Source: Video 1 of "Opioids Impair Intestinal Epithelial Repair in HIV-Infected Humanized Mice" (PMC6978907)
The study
The authors ask how opioids and HIV affect the gut lining, using HIV-infected humanized mice, patient tissue and cultured organoids. The organoids come from small-intestinal crypts of wild-type mice or Tg26 mice (which carry an HIV-1 transgene lacking gag and pol), embedded in Matrigel and cultured with saline or 1 µM morphine.

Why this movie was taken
It is one of four live-imaging movies of these crypt organoids, recorded in an IncuCyte. The file has no descriptive caption and the frames carry no condition label; from file order it is probably the wild-type, saline culture, but this is not certain. Single panel, greyscale, apparently transmitted light, no fluorescent marker. The printed clock runs from day 0, 0:00 to day 5, 0:00; with about 31 distinct frames this suggests roughly 4 h per frame (inferred, not stated). Field 1.00 x 1.00 mm; scale bar 200 µm.

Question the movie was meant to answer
How do the size and shape of the organoids in this culture behave over five days?

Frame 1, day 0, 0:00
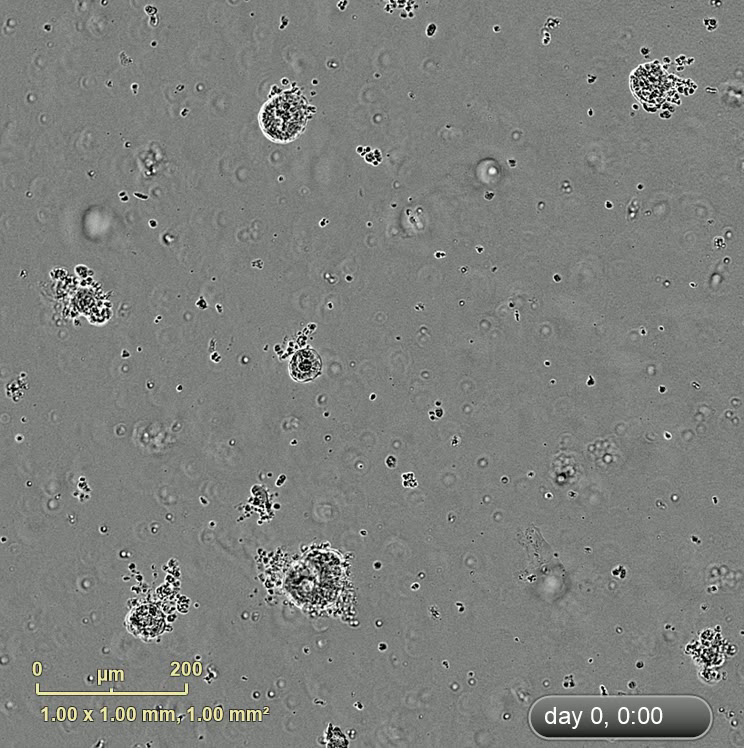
Each compact cluster here is probably a small-intestinal crypt, or a piece of one, that has begun to rebuild an epithelium inside Matrigel. In such cultures generally, Lgr5+ stem cells divide beside Paneth cells, which supply Wnt and Notch signals, while the matrix provides laminin and cues for polarity. The fragment seals into a sphere with its apical side facing a lumen. Fluid secretion and division enlarge it, Paneth-containing regions bud out as new crypts, and spent cells are shed into the lumen. Size and budding therefore give a readout of stem-cell output and differentiation, which HIV proteins or morphine might disturb; this field is probably the untreated wild-type baseline.

At the start, the epithelium is at an early, unbudded stage. The best-formed bodies are round, about 45–70 µm across, and have a smooth, continuous edge on at least one side, suggesting that their cells have already sealed together. Small round cells and fragments cling to their flanks, probably cells that died or came loose during isolation. Other clusters are ragged, without a clear boundary, and may be failing or still reorganising. No large clear lumen is evident, and the scattered single cells and debris cannot be judged for viability without a marker.

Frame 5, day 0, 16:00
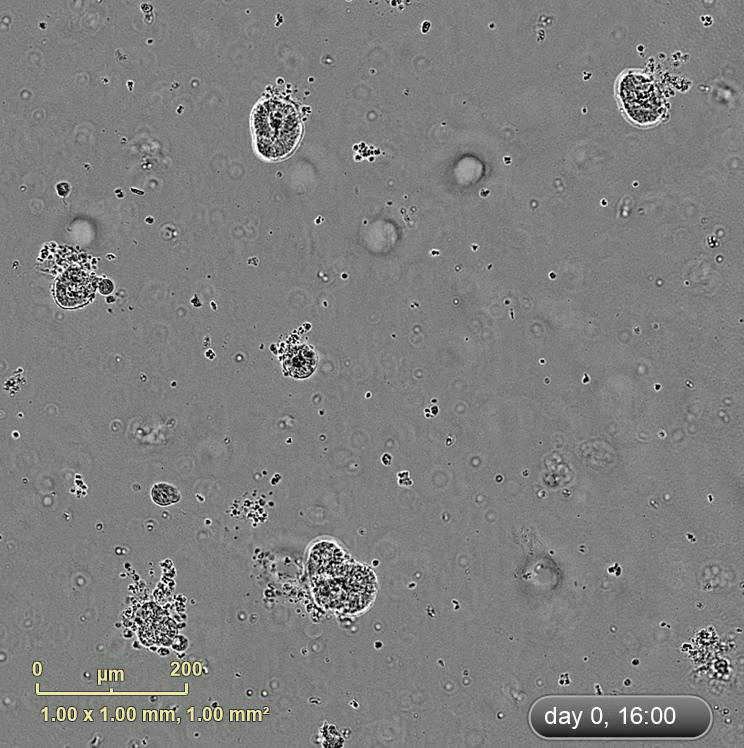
The fragments are sorting into survivors that rebuild a sealed epithelium and others that fall behind. The ragged largest and left-side clusters, which I had flagged as possibly failing, were mostly reorganising: each now has a smooth-edged body, with loose cells left to one side. Adhesion and actomyosin tension along the outer surface probably pull the living cells together while dead cells are excluded. The upper sphere has become an oval about 85 µm long with a dark central slit, possibly an early lumen. The largest body became two-lobed only in the last four hours, which may mark early budding, though folding or unequal growth could look similar.

A small cluster left its debris and crawled. Its fastest run was about 95 µm between 4 and 8 h, when it was stretched out with a thin trailing strand. By 12 h it had rounded up about 135 µm from its start, and by 16 h it had turned back by nearly 20 µm. It probably migrated by pulling on the matrix; chick intestinal organoids crawl through Matrigel at a similar 10–20 µm per hour (PMC6514079). Meanwhile, the lower-left cluster lost its smooth edge, suggesting failing cohesion, and the small central sphere barely grew.

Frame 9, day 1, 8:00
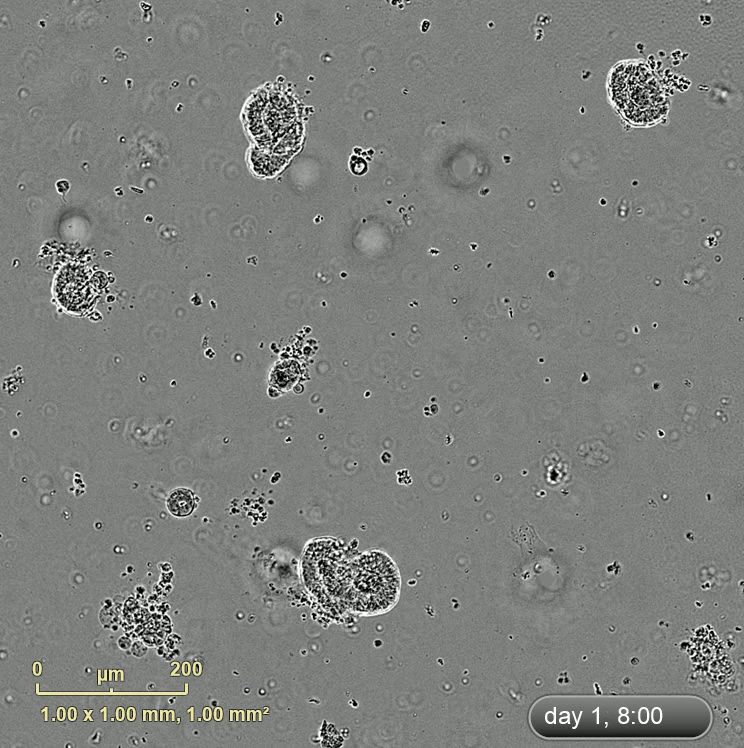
The surviving organoids have moved from sealing to growth and shaping. The largest widens from about 95 to 130 µm, and its notch persists and deepens between two nearly equal lobes. This argues against a passing fold, though uneven expansion could still explain it. The upper oval lengthens from about 85 to 130 µm: its lower end first tapers, then is set off by a clear constriction in the last 4–8 h, a better candidate for a crypt bud. In intestinal organoids generally, actomyosin-driven apical constriction in the crypt and osmotic changes in lumen volume drive such shapes (PMC11999871), with local division supplying cells. Paneth cells cannot be identified here.

The small migrating cluster continues back toward the debris it left, by about 25–35 µm, and stops by day 0, 20:00. It is now round with a bright centre from day 1, 0:00, probably a lumen as its cells polarise and secrete fluid. The upper-right organoid enlarges without a lasting bud. The lower-left cluster breaks into loose, swollen cells, probably dying, and the central sphere pulls away from its debris without growing.

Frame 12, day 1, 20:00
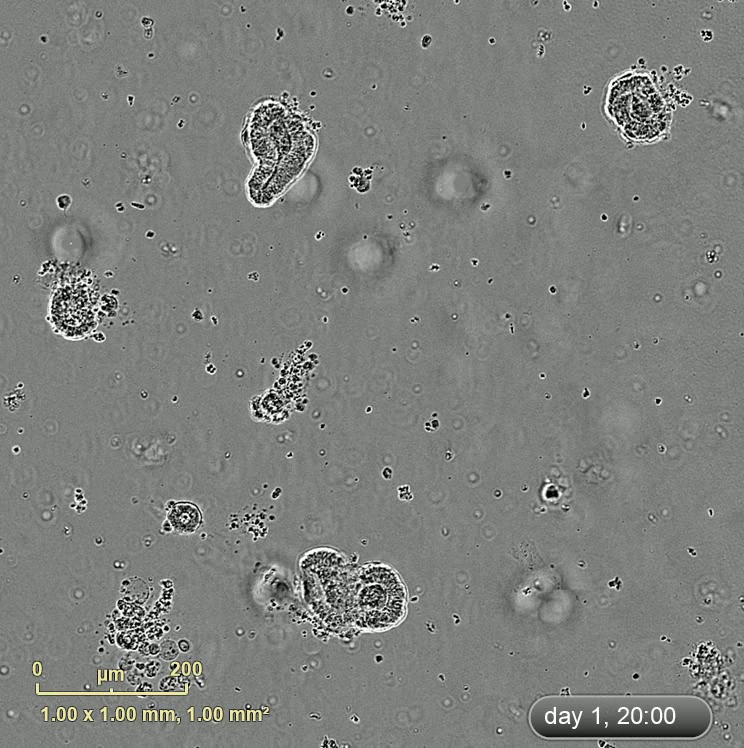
The stronger organoids are now organising walls around internal cavities. In the upper oval, the constriction did not seal off a piece: its outer side smooths while the inner notch persists, and by 20:00 a narrow slit runs from the body into the lower end. This bent tube, now about 140 µm long, fits an early crypt-like bud with a continuous lumen, although bending of an elongating epithelium could look similar. At 16:00 a thin crescent, about 10 µm thick, also appears on the body's notched flank and remains faint at 20:00, perhaps a small outgrowth lying partly beneath or above the body. The right lobe of the largest organoid shows a thick, radially striped wall around a small central cavity, consistent with tall polarised cells facing inward. The upper-right organoid gains a similar layered interior with little growth, so wall organisation is outpacing enlargement there.

The left body enlarges slightly and keeps a smooth lower rim while loose cells cling around it, so it is still holding together. The weaker bodies do not: the central sphere rounds up at 12:00, shifts about 30 µm from its debris, then loses its smooth rim, trailing cells, while the lower-left cluster keeps disintegrating.

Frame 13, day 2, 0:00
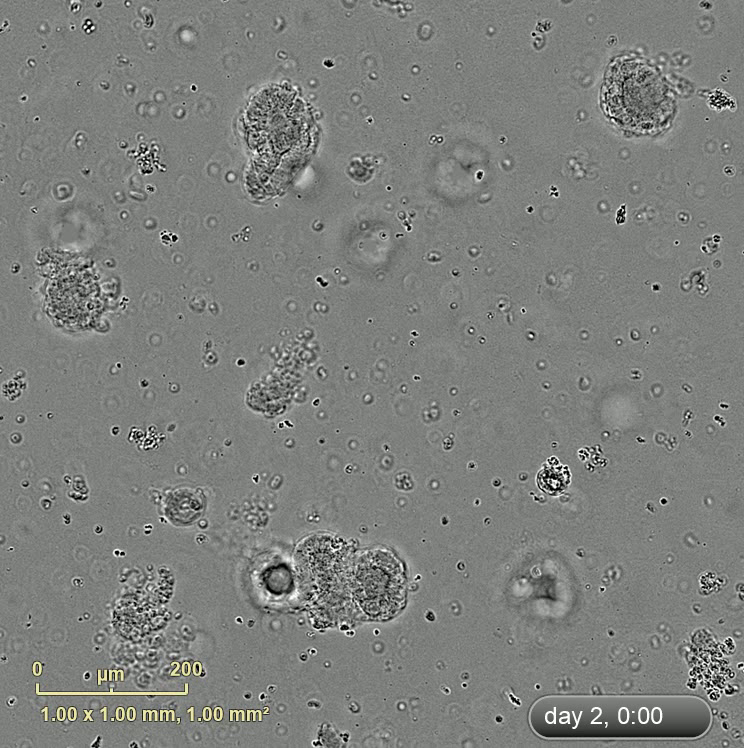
The main organoids probably kept their walls and shape over these four hours, with at most modest growth. Their crisp outlines fade together with those of the dead-cell clumps beside them, while other particles sharpen, so the focal plane has moved; the lost rims are not evidence of epithelial breakdown.

The upper organoid keeps its inner notch between a broad body and narrower lower end, supporting a lasting bend or bud-like constriction. The largest organoid keeps its cleft, and the right lobe's central compartment looks wider. Fluid secretion and shed cells could be filling that lumen, but a different optical section would also explain it. The upper-right organoid measures roughly 10% wider, although blur inflates its edge.

The round, granular cluster now visible at right and the ring beside the largest organoid probably lay at other depths; neither shows new organoid formation or budding. The failing clusters remain ragged, with no sign of resealing.

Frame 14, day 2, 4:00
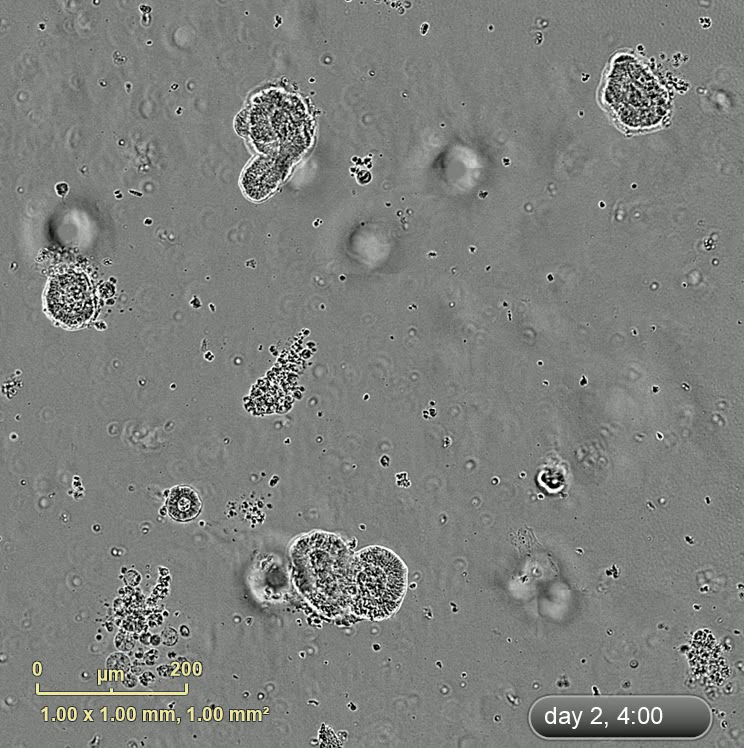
The surviving organoids kept their sealed epithelia, and the return of sharp focus shows this more than any fresh burst of growth. The upper organoid, still about 155 µm long, has a continuous rim around a broad body and a rounded, narrow-necked lower lobe, strengthening the crypt-bud reading. The thin crescent on its flank has bulged into a cap about 35–40 µm long. Because it grew out in place from that sliver, it is probably a second bud, though the body's rim still crosses its base and an adhering cell group cannot be ruled out.

The left body also keeps a smooth rim, with its loose cells outside. The largest organoid keeps its cleft and the radial wall of its right lobe, but neither the wider lumen there nor the upper-right organoid's 10% widening is confirmed.

The small migrated cluster is a neat ring about 50 µm across around a bright centre, fitting a polarised cyst. The central sphere is now a heap of separate round cells, so its cohesion has failed, probably through cell death.

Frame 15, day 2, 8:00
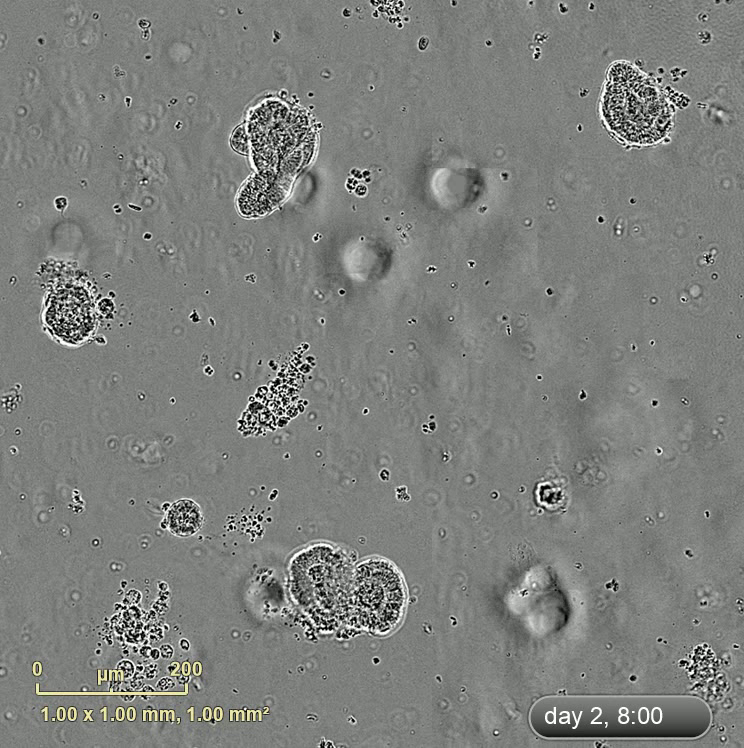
The surviving organoids are refining their shape more than enlarging, with wall architecture becoming easier to read. In the upper organoid, the right wall shows radial striping like that of tall columnar cells facing inward, and a narrow line leads toward the neck of the lower lobe, supporting a bud whose lumen joins the main cavity. Its length, about 160 µm, is barely changed. The flank cap persists and domes outward with its own smooth rim. The main body's edge still runs between them, which fits a bud lying at a slightly different depth; its steady outgrowth in place makes an attached cyst the less likely reading.

The upper-right organoid now carries a rounded knob about 40 µm wide at its upper end. This may be its first bud, but it needs to persist.

The largest organoid keeps its cleft, and its left lobe now shows a layered wall around an inner compartment. The small cyst stays round at about 50 µm; its bright centre has disappeared, which a slight focal change could explain, so lumen collapse is not established. The failed clusters show no resealing.

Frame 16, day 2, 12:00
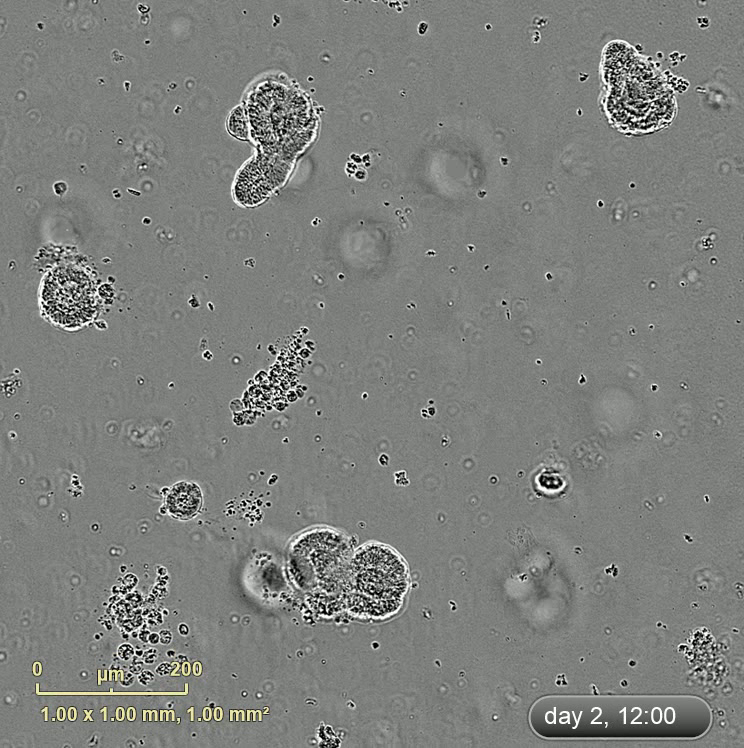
The surviving organoids have moved back into visible growth, and it goes mainly into elongating lobes. The upper-right organoid's knob persists, extends and gains a clear waist, while the whole body lengthens from about 115 to 125 µm. This supports a first crypt bud, probably driven by local division and narrowing at its neck, though neither is visible directly.

The upper organoid reaches about 170–175 µm, with its lower lobe drawn out beyond a deeper notch. The flank cap enlarges slightly. The main body's rim still crosses its base, so a shared lumen cannot be seen, but its continued outgrowth favours a second bud.

The largest organoid widens little, but its left wall now encloses a smooth oval patch and a line sets off the lower edge of its right lobe. These could be local lumen or wall folding; because out-of-focus bodies also changed appearance, a different optical section may have revealed them. The left body widens by perhaps 10%. The dead-cell heaps still do not reseal.

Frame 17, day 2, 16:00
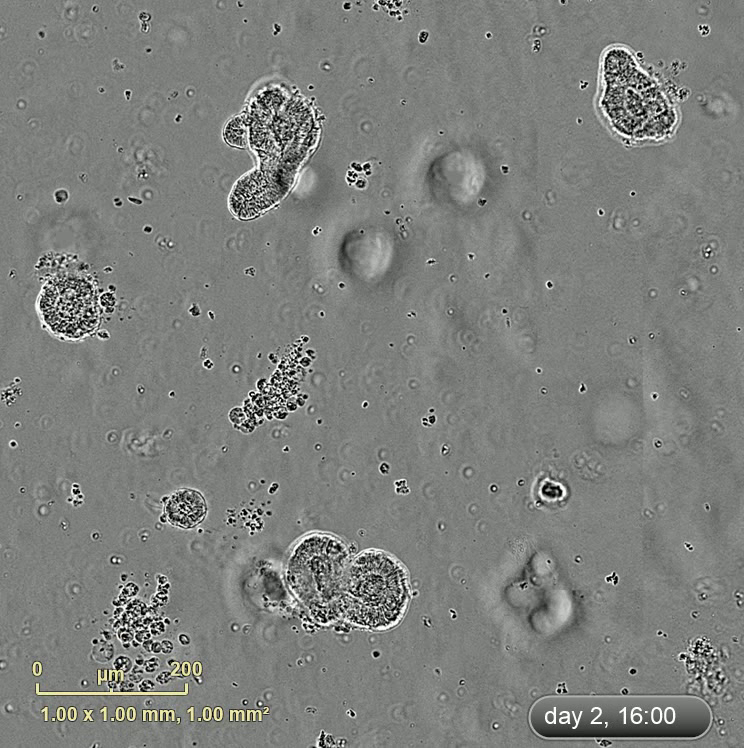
The surviving organoids continue to shape a lumen-centred epithelium, with slow growth going mainly into buds. In the upper organoid, fine lines converge from the broad body toward the neck, flanked by radial striping: probably a collapsed lumen where the apical faces of tall cells meet. Its lower lobe swings farther outward as the inner notch opens, and length reaches about 180 µm. The flank cap bulges slightly more and is itself radially striped, so it is probably epithelium rather than loose cells, though no shared lumen is visible.

The upper-right organoid keeps its tapered bud and now has a scalloped base and a small central cavity, at about 130–135 µm long.

In the largest organoid, the oval patch and lower dividing line are gone, so those were probably optical-section effects; the right lobe again surrounds a small central lumen. A three-lobed body at another depth may be a budded organoid, but focal change prevents dating its buds. Failed heaps stay loose.

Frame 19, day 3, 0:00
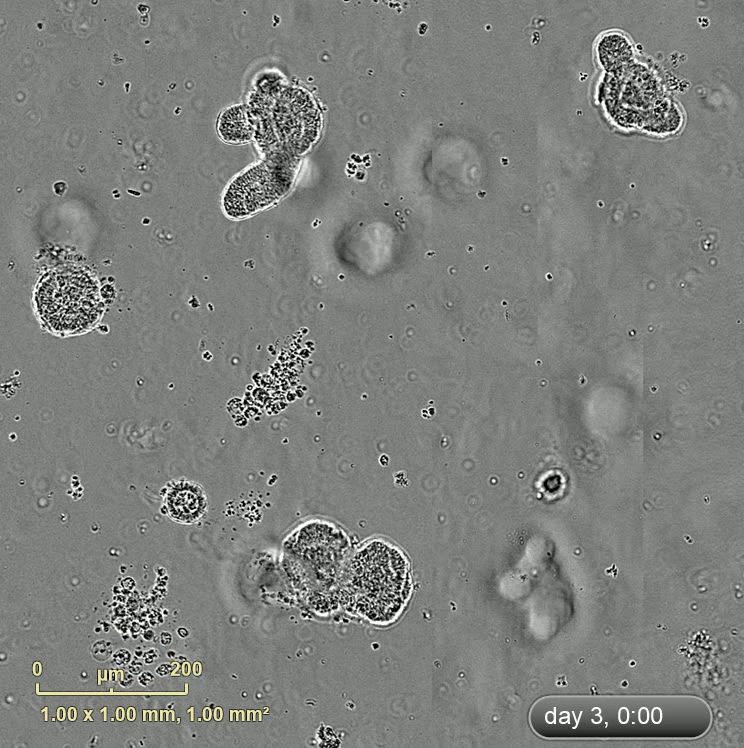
The stronger organoids have entered multi-bud growth, setting up new crypt-like domains rather than just swelling. The upper-right organoid's first bud rounds into a knob about 50 µm wide on a sharp waist, while its opposite corner points outward at 20:00 and becomes a second, cleft-bounded lobe by 0:00. In such organoids generally, stem and Paneth cells concentrate in buds, so several proliferative niches are probably forming here.

In the upper organoid, the lower lobe stretches into a finger beyond its narrow neck. The flank cap grows from about 35 to 45 µm across, and the rim separating it from the body fades, which fits a second bud. A dark knob also rises at the top, probably a third bud, though slightly out of focus.

The largest organoid enlarges modestly without new lobes, and the left body widens roughly 10% but stays spherical. The small cyst, a little under 60 µm across, now shows a thick wall around a bright cavity holding dark granules. The granules are probably shed cells in its lumen.

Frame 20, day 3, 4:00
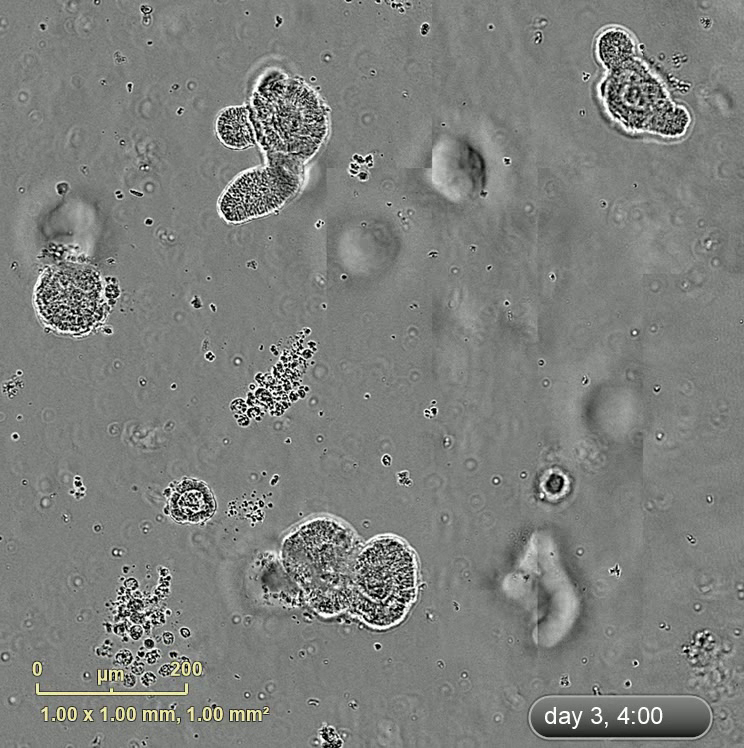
The organoids continue to grow while the buds set up around day 3, 0:00 become better defined, which fits continued division in crypt-like domains. In the upper-right organoid, the second lobe pushes about 5 µm farther out and narrows behind its tip, so it now reads more convincingly as a bud. The body between the two buds shows concentric layers around a small centre, probably a wall around a lumen.

The upper organoid lengthens slightly, and radial striping is clearer in its body and lower lobe, consistent with tall cells facing inward. Its flank bud stays near 45 µm. The rim at its base is distinct again, so any opening between its lumen and the body's lies out of view. The largest organoid widens roughly 5%, with a striped wall around an inner compartment in its right lobe.

The small cyst keeps its thick wall around a granule-holding cavity and is slightly larger, at about 60 µm. The left body stays unbudded.

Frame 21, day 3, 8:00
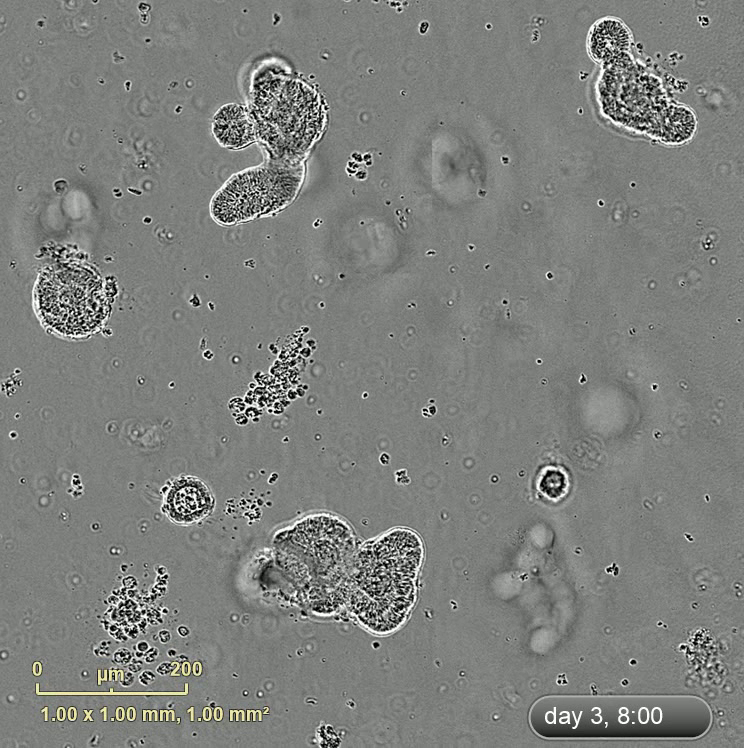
The organoids are in a fast phase of budding, and the largest one now joins in. Its right lobe lengthens from about 130 to 145–150 µm, and its smooth outer edge dents inward, leaving a bulge on each side. Faster expansion of two domains, or tightening of the wall between them, probably splits it into two crypt-like lobes. The dent must persist to be convincing.

In the upper-right organoid, both knobs extend and round up behind their waists while the body between them changes little, and overall length rises from about 165 to 185–190 µm. Growth concentrated at the tips fits local division there, though fluid entering the buds could also help round them.

The upper organoid's lower lobe reaches about 10 µm farther, with its wall still striped by tall cells, and its top knob rises, strengthening the third-bud reading. The left body still shows no bud and the small cyst barely changes, so growth remains uneven. The deeper, blurred organoid at right now ends in rounded knobs about 145 µm apart and looks longer overall, so it is probably budding too, although focus softens its outline.

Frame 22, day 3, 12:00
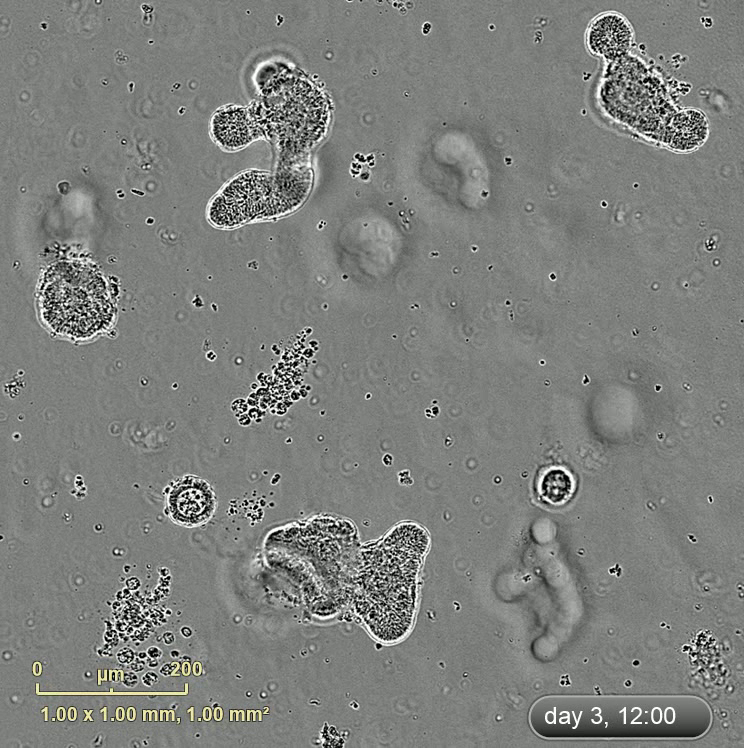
The stronger organoids continue to bud, with growth drawing new lobes away from their parent bodies. The right lobe of the largest organoid lengthens by another 15–20 µm, to about 165 µm. Its outer dent persists but broadens into a shallow concavity beneath a narrower, rounded upper end. That favours one crypt-like bud extending upward over the even split I proposed, probably through local division and narrowing behind the tip. A rounded rim also begins to protrude beneath its left lobe, perhaps another bud.

In the upper organoid, a short neck now bridges the flank lobe to the body, as expected of a bud, though no shared lumen is visible. The stalk to its lower lobe is narrower and the lobe itself longer. The upper-right organoid pushes its lower knob farther out behind a sharper waist.

The deeper organoid at right shows a long curved trunk with rounded ends. Those ends have moved from about 145 to 160 µm apart, so the growth is real despite the blur. The left body remains unbudded and the loose-cell heaps do not recover.

